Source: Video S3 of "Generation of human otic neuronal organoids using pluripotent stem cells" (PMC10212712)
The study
The authors grow three-dimensional organoids from human embryonic stem cells (lines H9 and CTS-Q2), using stepwise culture conditions meant to follow the development of spiral ganglion neurons, the neurons that carry signals from the hair cells of the inner ear. They then examine cell types, gene expression and activity.

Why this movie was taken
It belongs to the calcium imaging of whole, living organoids at differentiation day 60, apparently without added glutamate (spontaneous condition). The organoid was loaded with Fluo-4 AM (green, brighter when calcium rises) and imaged on an inverted confocal microscope at room temperature. Single panel. Red outlines mark regions chosen by the authors for measurement: one central region and four around it. The movie has no caption of its own; the parent cell line is probably H9 but is not stated for this file. Images were taken every 5–10 s; the printed clock runs from 0 to about 28 min 33 s. Scale bar 20 µm.

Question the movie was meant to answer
Does the calcium signal change over time in the outlined central region and in the regions around it, and are any changes related in time?

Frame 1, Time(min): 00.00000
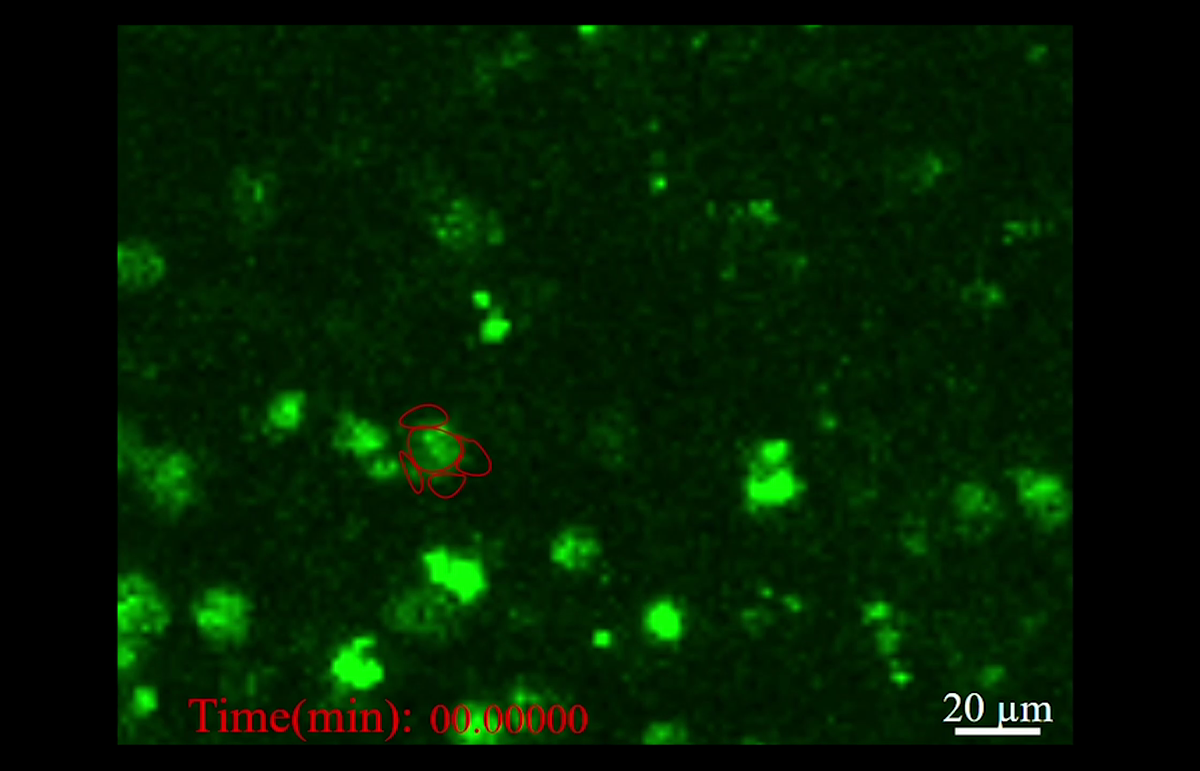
This is living tissue from a day-60 human otic neuronal organoid, in which stem-cell-derived cells are being steered toward spiral ganglion neurons. In the cochlea these neurons receive glutamate from hair cells, and their spikes open voltage-gated calcium channels. Other work shows that immature auditory neurons also fire before hearing begins, driven by supporting cells and hair cells, and that glia can signal through calcium released from the ER. Pumps and exchangers then return cytosolic calcium to its low resting level, more slowly at room temperature. Fluo-4 reports the balance of entry, release and removal. With apparently no glutamate added, the recording asks whether one central cell and its surroundings generate calcium changes themselves, and whether these are linked in time.

At the start, the outlined central region, about 12 µm across and so about the size of a cell body, holds a modest, patchy signal, while the four regions around it are near background. These could be dim cells, processes or poorly loaded tissue. Elsewhere, a few compact bodies are very bright; they may have high calcium, but heavy dye loading or dying cells that have lost calcium control could look the same. Grainy signal in others probably includes dye trapped in organelles. A single frame gives a baseline, not activity, and Fluo-4 does not identify neurons.

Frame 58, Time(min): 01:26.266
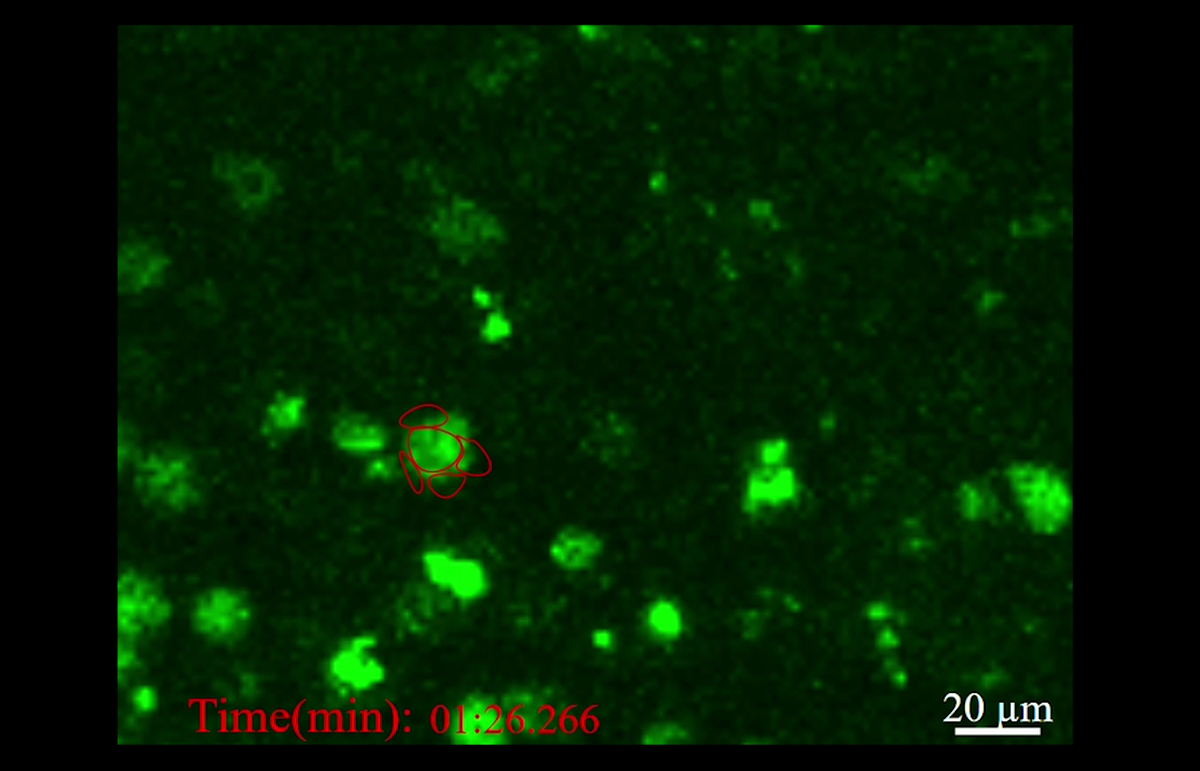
Individual cells are now raising their calcium without added glutamate, each on its own schedule. A cell at the bottom edge climbs from about 0:17 and peaks near 0:51. A cell toward the upper left peaks near 1:09 and has partly dimmed by 1:26, leaving a ring with a darker middle, perhaps the nucleus. A cell at the right edge starts rising at about the same time and is still climbing at 1:26. The central cell stays near baseline through 1:17, then brightens clearly by 1:26.

A lobe beside the central cell, in the gap between the upper and right regions, moves first: it has already made more than half of its rise by 1:17, while the core has barely changed. It could be a process of the same cell, a bulge or a touching neighbour, so the lead of about one 9 s sample shows order, not which one drives the other. The compact, very bright bodies barely change, which argues against a general shift in focus or illumination. Bursts of spikes opening calcium channels or ER release could both drive such rises; this sampling cannot separate them.

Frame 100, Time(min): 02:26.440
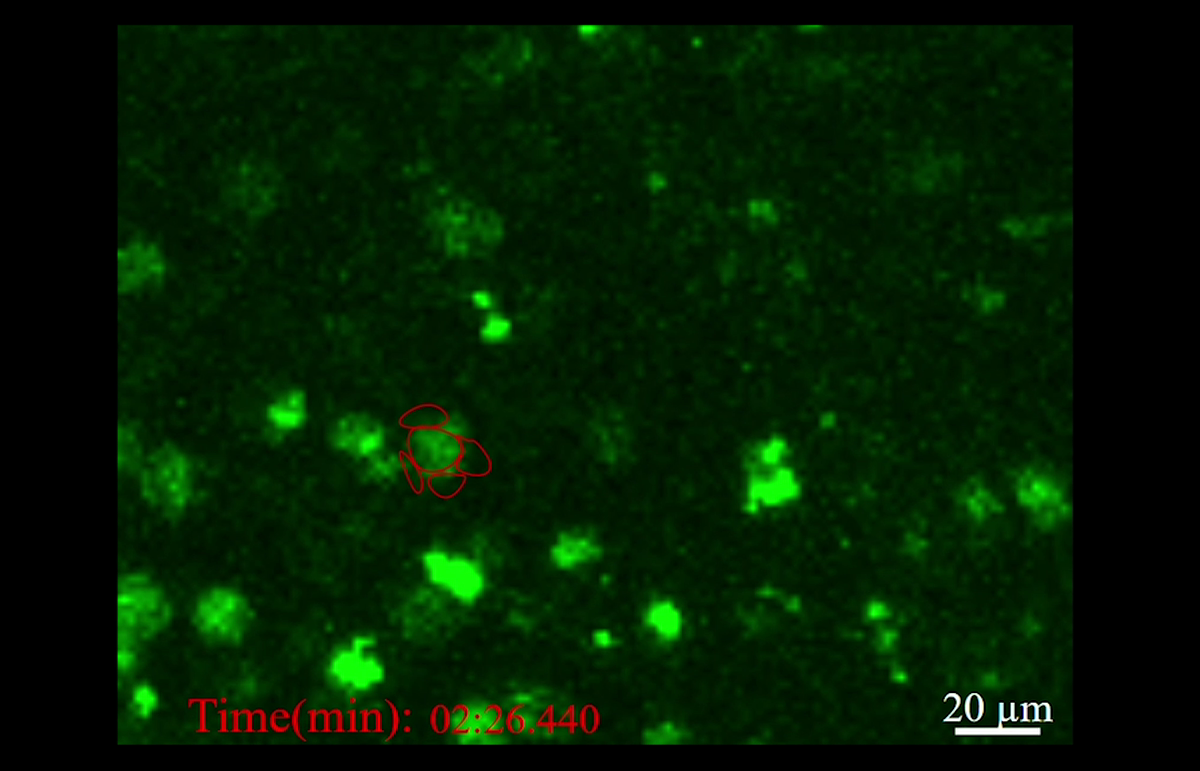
The cells that raised their calcium are now clearing it, so these were transients rather than a lasting loss of calcium control. The central cell is brightest around 1:26–1:35, loses half of its rise within about 9 s, then sinks to its starting level by about 2:17. The right-edge cell stays high until about 1:43 and declines more gradually, close to rest by 2:26. A cell at the bottom edge also fades, and the upper-left ring cell has sunk to a faint haze.

Recovery over tens of seconds is much slower than the fall after a single neuronal spike. It probably reflects prolonged firing or ER release, with pumps and exchangers slowed at room temperature; glia or progenitors could do the same.

The lobe beside the core clears later: it still holds nearly half of its rise at about 2:09, when the core has almost recovered. Having started earlier and recovered later, it behaves as a partly separate compartment rather than blur from the core. The central and right-edge transients overlap, but the cells are about 140 µm apart and most cells between them stay steady, so no travelling wave is evident in this plane.

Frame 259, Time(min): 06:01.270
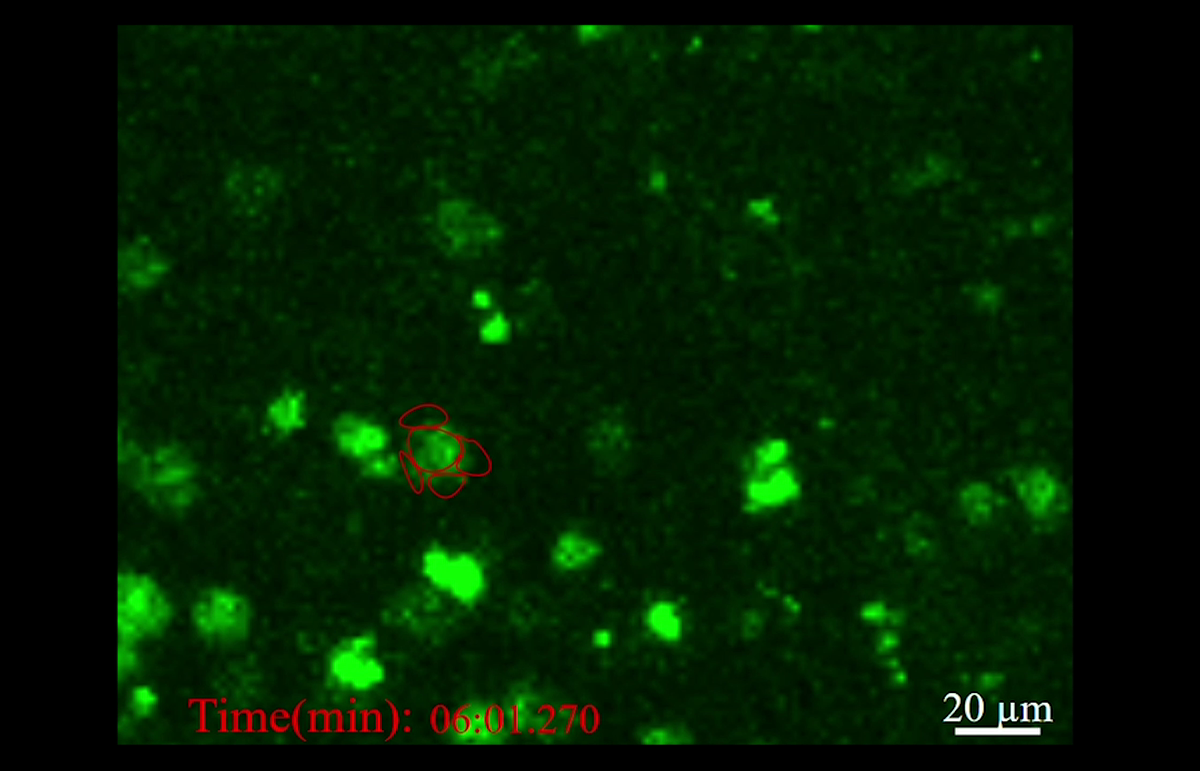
The central cell repeats its calcium rise with no added stimulus. It stays at a modest level through about 4:09, begins to rise at 4:18, peaks at 4:35, is lower at 5:18 and back to modest by 6:01. This second peak comes about three minutes after the first, so the cell can reset and fire again, which a dying cell would be unlikely to do. The upper-left ring cell also repeats, peaking near 3:00 and again near 4:52, while the right-edge cell shows no second rise. These differing schedules suggest local pacing, perhaps by ER release and refilling or by bouts of spiking, rather than one shared driver.

At 4:35 signal also appears in the right, lower and left surrounding regions, strongest where the right and lower regions meet; the lobe that lit in the first event hardly responds. A different part of the surroundings therefore joins this time. Its rise is not separable in time from the core's, so direction of spread is unknown. By 6:01 a cell at the lower-left edge and the larger cell of the adjacent pair have brightened, each on its own.

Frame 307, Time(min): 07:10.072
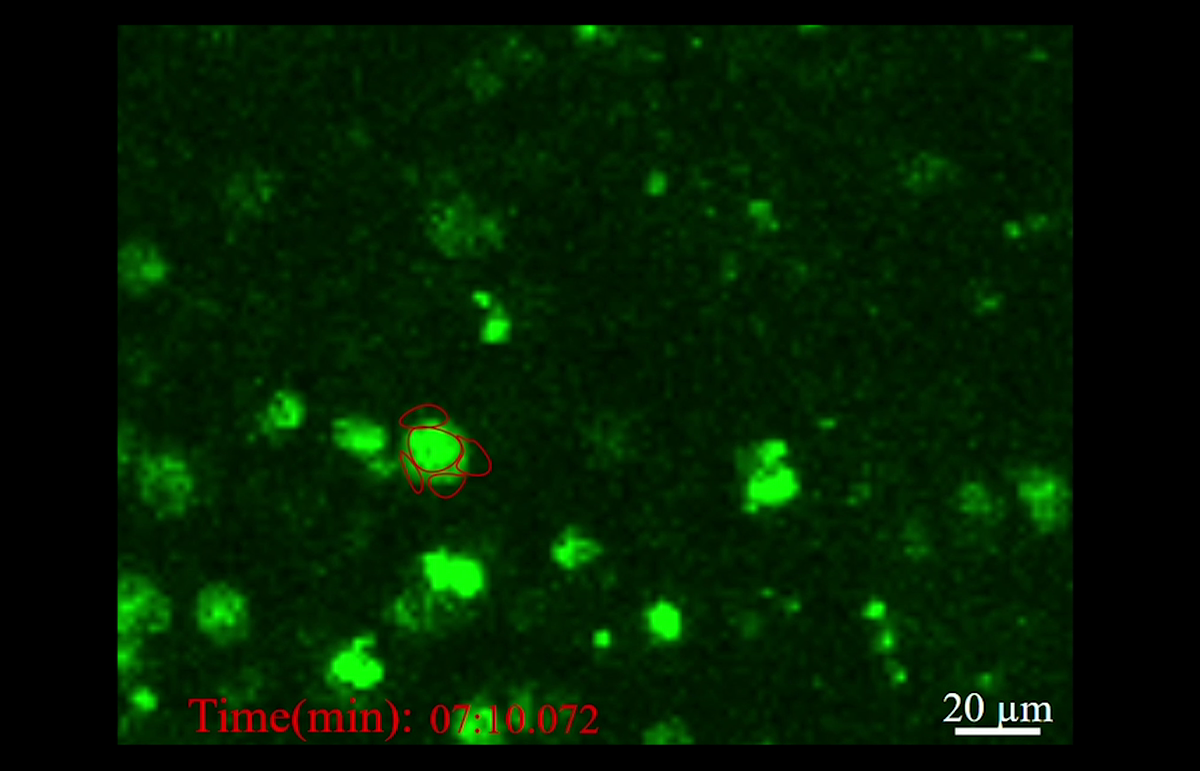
The central cell launches a third calcium rise, and this onset is abrupt. It holds a modest, steady level from 6:01 through 6:53, then fills with strong signal by 7:10, so it climbed within about 17 s. A quiet plateau followed by a steep jump suggests a threshold process: a burst of spikes opening calcium channels, or ER release in which calcium triggers further release. The onset comes roughly two and a half minutes after the second, a little sooner than the previous gap, so the pacing is repeated but not clock-like.

Signal at 7:10 extends just past the outline on every side as a narrow rim, but the outer parts of the surrounding regions stay dark and no separate lobe lights up. That fits the cell's own margin or blur from a very bright core better than spread to neighbours. The larger cell of the adjacent pair, which had been finishing its own small rise, brightens only slightly. Separately, the upper-left cell shows a brief rise near 6:18, and the lower-left edge cell has dimmed, again on their own schedules.

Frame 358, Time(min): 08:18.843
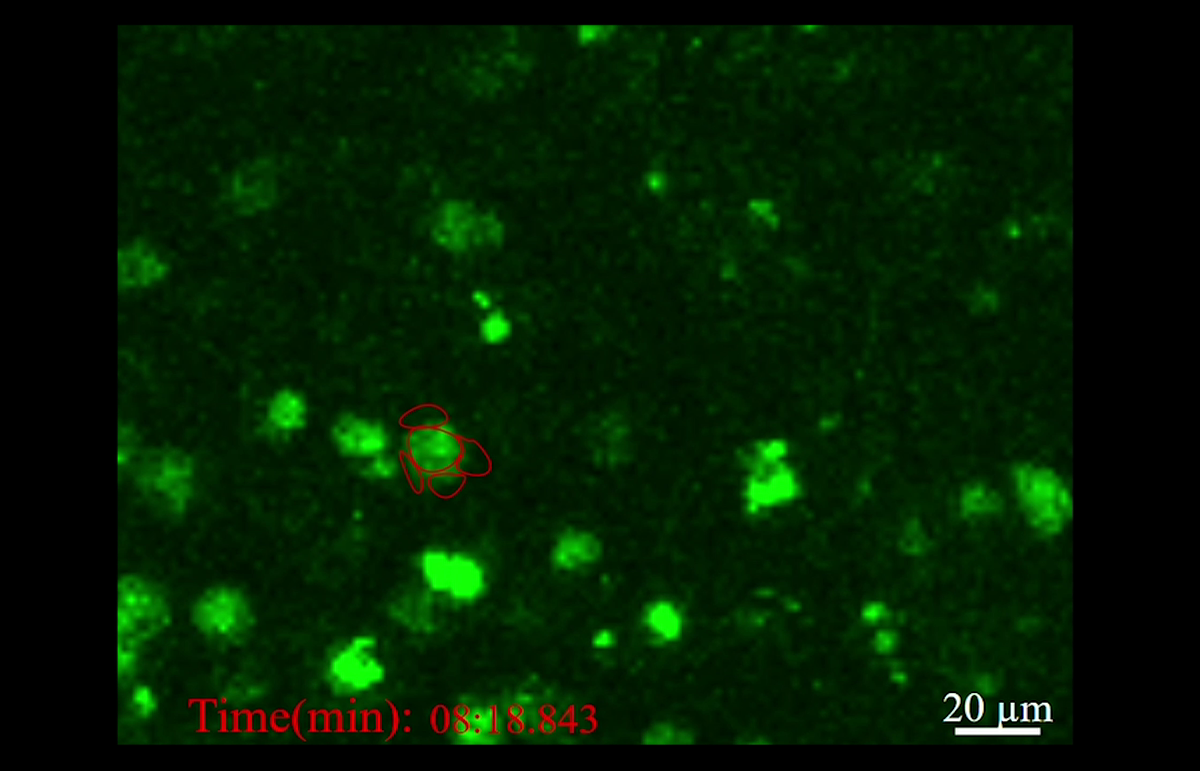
The central cell ends its third calcium rise by removing calcium, quickly at first and then more slowly. Its signal is highest at 7:10, already clearly lower by 7:18, then slides to a modest level by 8:18. Entry or release therefore probably shut off soon after the abrupt onset, leaving pumps and exchangers to clear the rest; unbinding from the cell's own calcium buffers could also stretch the tail. Signal at the inner margins of the surrounding regions fades with the core, and no later rise appears there, so this event again looks like one cell body with its edge rather than relay to neighbours.

The right-edge cell now starts a second rise: it is fairly steady through 8:01, then clearly brighter by 8:18. It can therefore repeat too, but more than six minutes after its first event. It rises over a minute after the central cell's onset, whereas their first events nearly coincided, which weakens the case for a shared trigger and favours separate pacing.

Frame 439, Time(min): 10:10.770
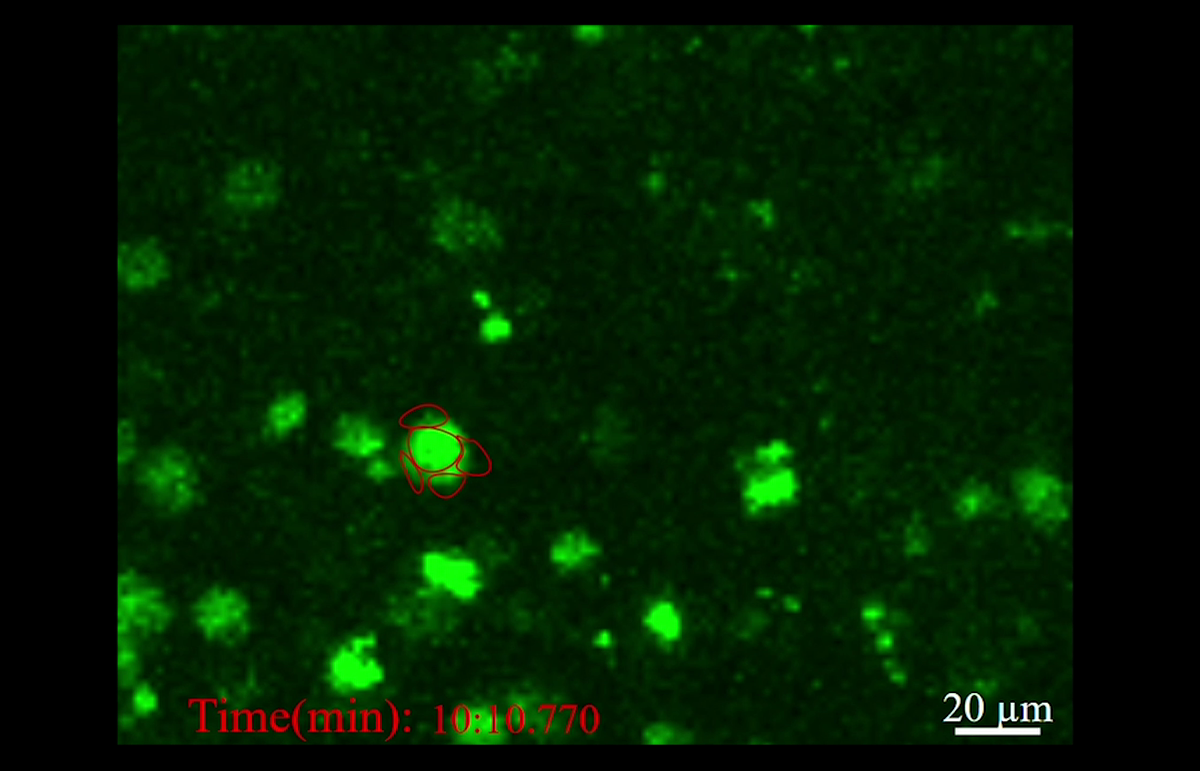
The central cell fires a fourth calcium rise, and again recovery precedes a sudden onset. Its clearance is interrupted by a small rebound at 8:27, after which calcium falls to a dim level at 9:36–9:45. It lifts only slightly by 10:02, then fills with very strong signal by 10:11, so nearly the whole climb fits within one sample of about 9 s. Rises near 1:30, 4:35, 7:10 and 10:11 put its events roughly two and a half to three minutes apart. Such slow, loosely regular pacing would fit ER stores refilling before calcium-triggered release, but intermittent bursts of spikes could produce it too.

Signal reaches the inner parts of the surrounding regions, contiguous with the core and strongest between the right and lower regions, and the adjacent pair does not rise. The core is no later than this margin, so the event may well begin in the core. The right-edge cell meanwhile clears its second rise, largely fading by 9:02, and stays low as the central cell fires, further weakening the case for a shared trigger between these two. The upper-left ring cell rises briefly at 8:27 and 10:02.

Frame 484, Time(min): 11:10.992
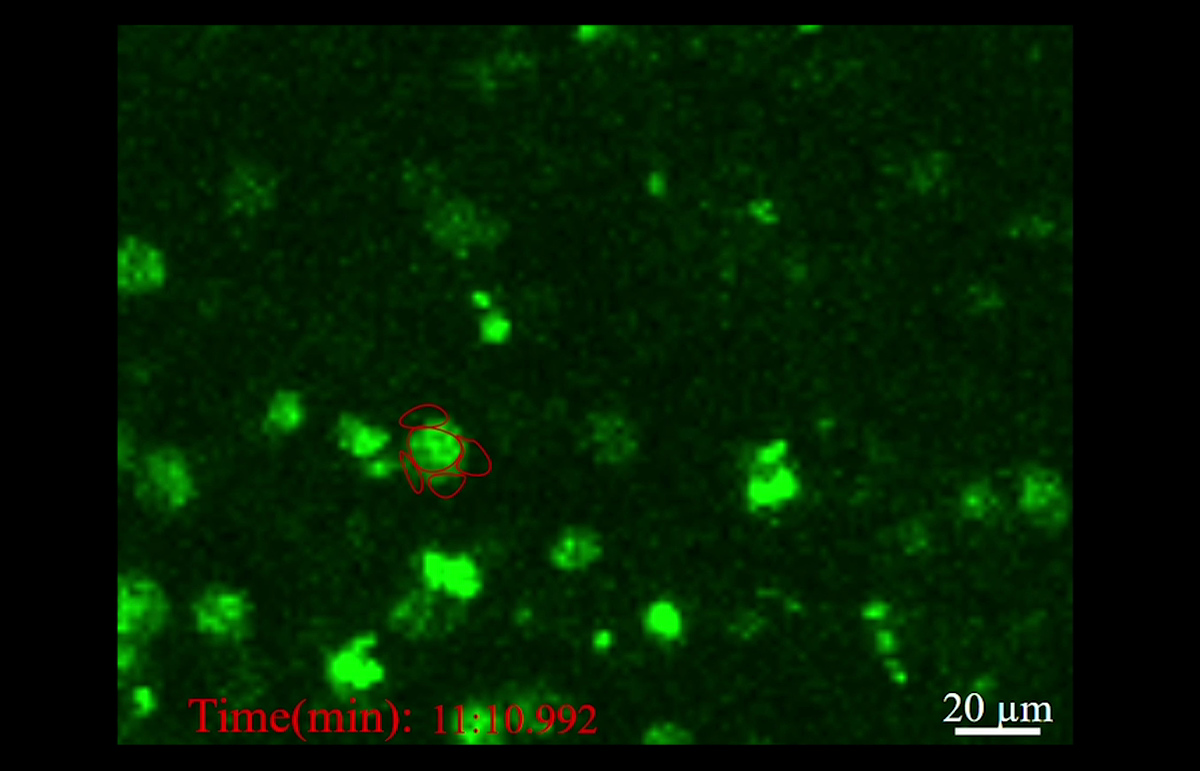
The central cell sustains its fourth calcium rise for nearly a minute before it shuts the source down. Its signal peaks at 10:19, is lower by 10:37, then holds a clearly raised shoulder from about 10:45 through 11:11, when it is still well above rest. After the third event the drop was already clear about 9 s past the brightest sample, so entry or release probably lasted longer this time, perhaps as repeated smaller releases, although display saturation flattens the true peak. Pumps and exchangers have yet to catch up.

The inner parts of the surrounding regions fade sooner than the core and hold only a faint rim during the shoulder, and the adjacent pair stays steady, so no delayed response appears next door. Elsewhere, the upper-left ring cell sinks to a faint haze, and a cell at the left edge below it brightens between 11:02 and 11:11. That cell may be starting its own rise; its distance and the lag of about a minute give little reason to link it to the central event.

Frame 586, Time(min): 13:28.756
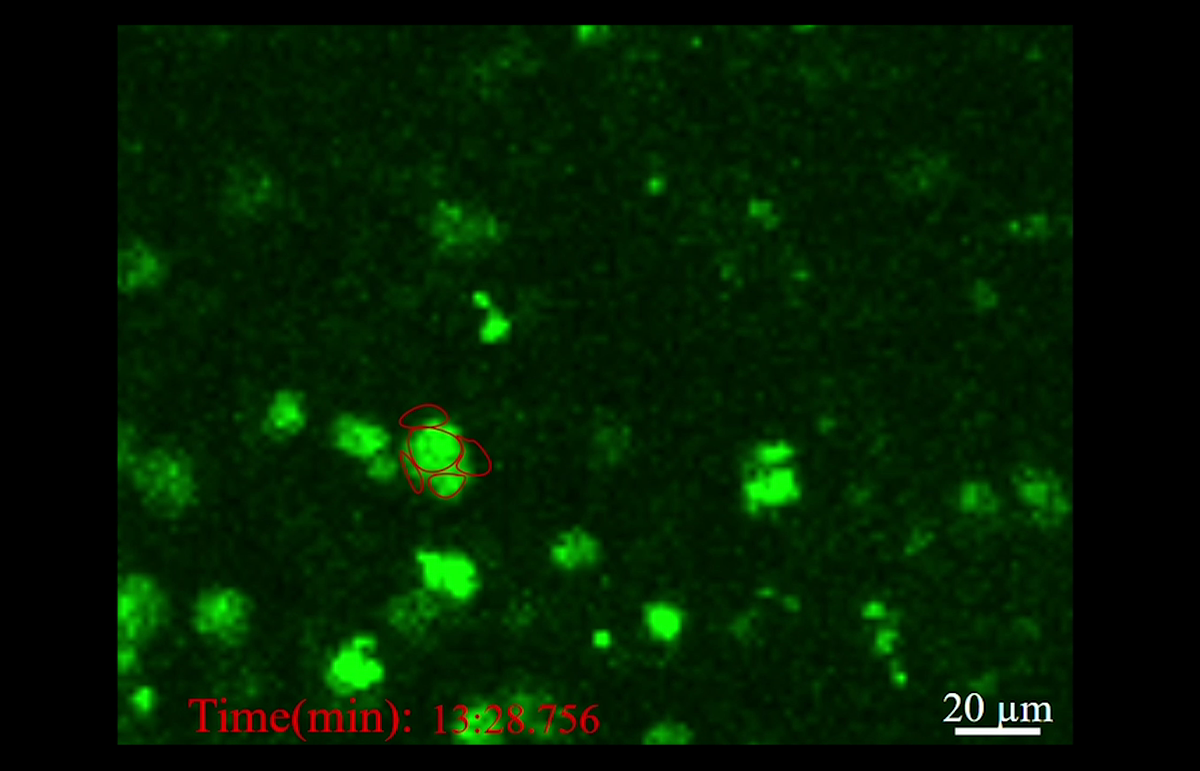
The central cell fires a fifth calcium rise after resting for well over a minute. It drops out of the fourth event by 11:37, stays dim and nearly flat through 13:12, then fills with very strong signal by 13:29. This onset comes about 3 min 10 s after the previous one, close to the usual spacing. Rest without a visible ramp again suggests a hidden variable recovering toward threshold, perhaps ER store refilling, though a spike burst remains possible.

The lower surrounding region now lights up over much of its area, far more than in the fourth event although the core is no brighter, while the upper and right regions change little. Blur from the core cannot explain that. The lower lobe also moves first: it is already above rest at 13:12, when the core has not changed, and both then climb together. As in the first event, part of the surroundings leads by about one sample, whether it is a process of the same cell or a touching neighbour. The larger cell of the adjacent pair brightens modestly around 13:20. The left-edge cell had dimmed by 11:37, so its rise was brief; the upper-left ring cell rises near 11:54, out of step with the central cell.

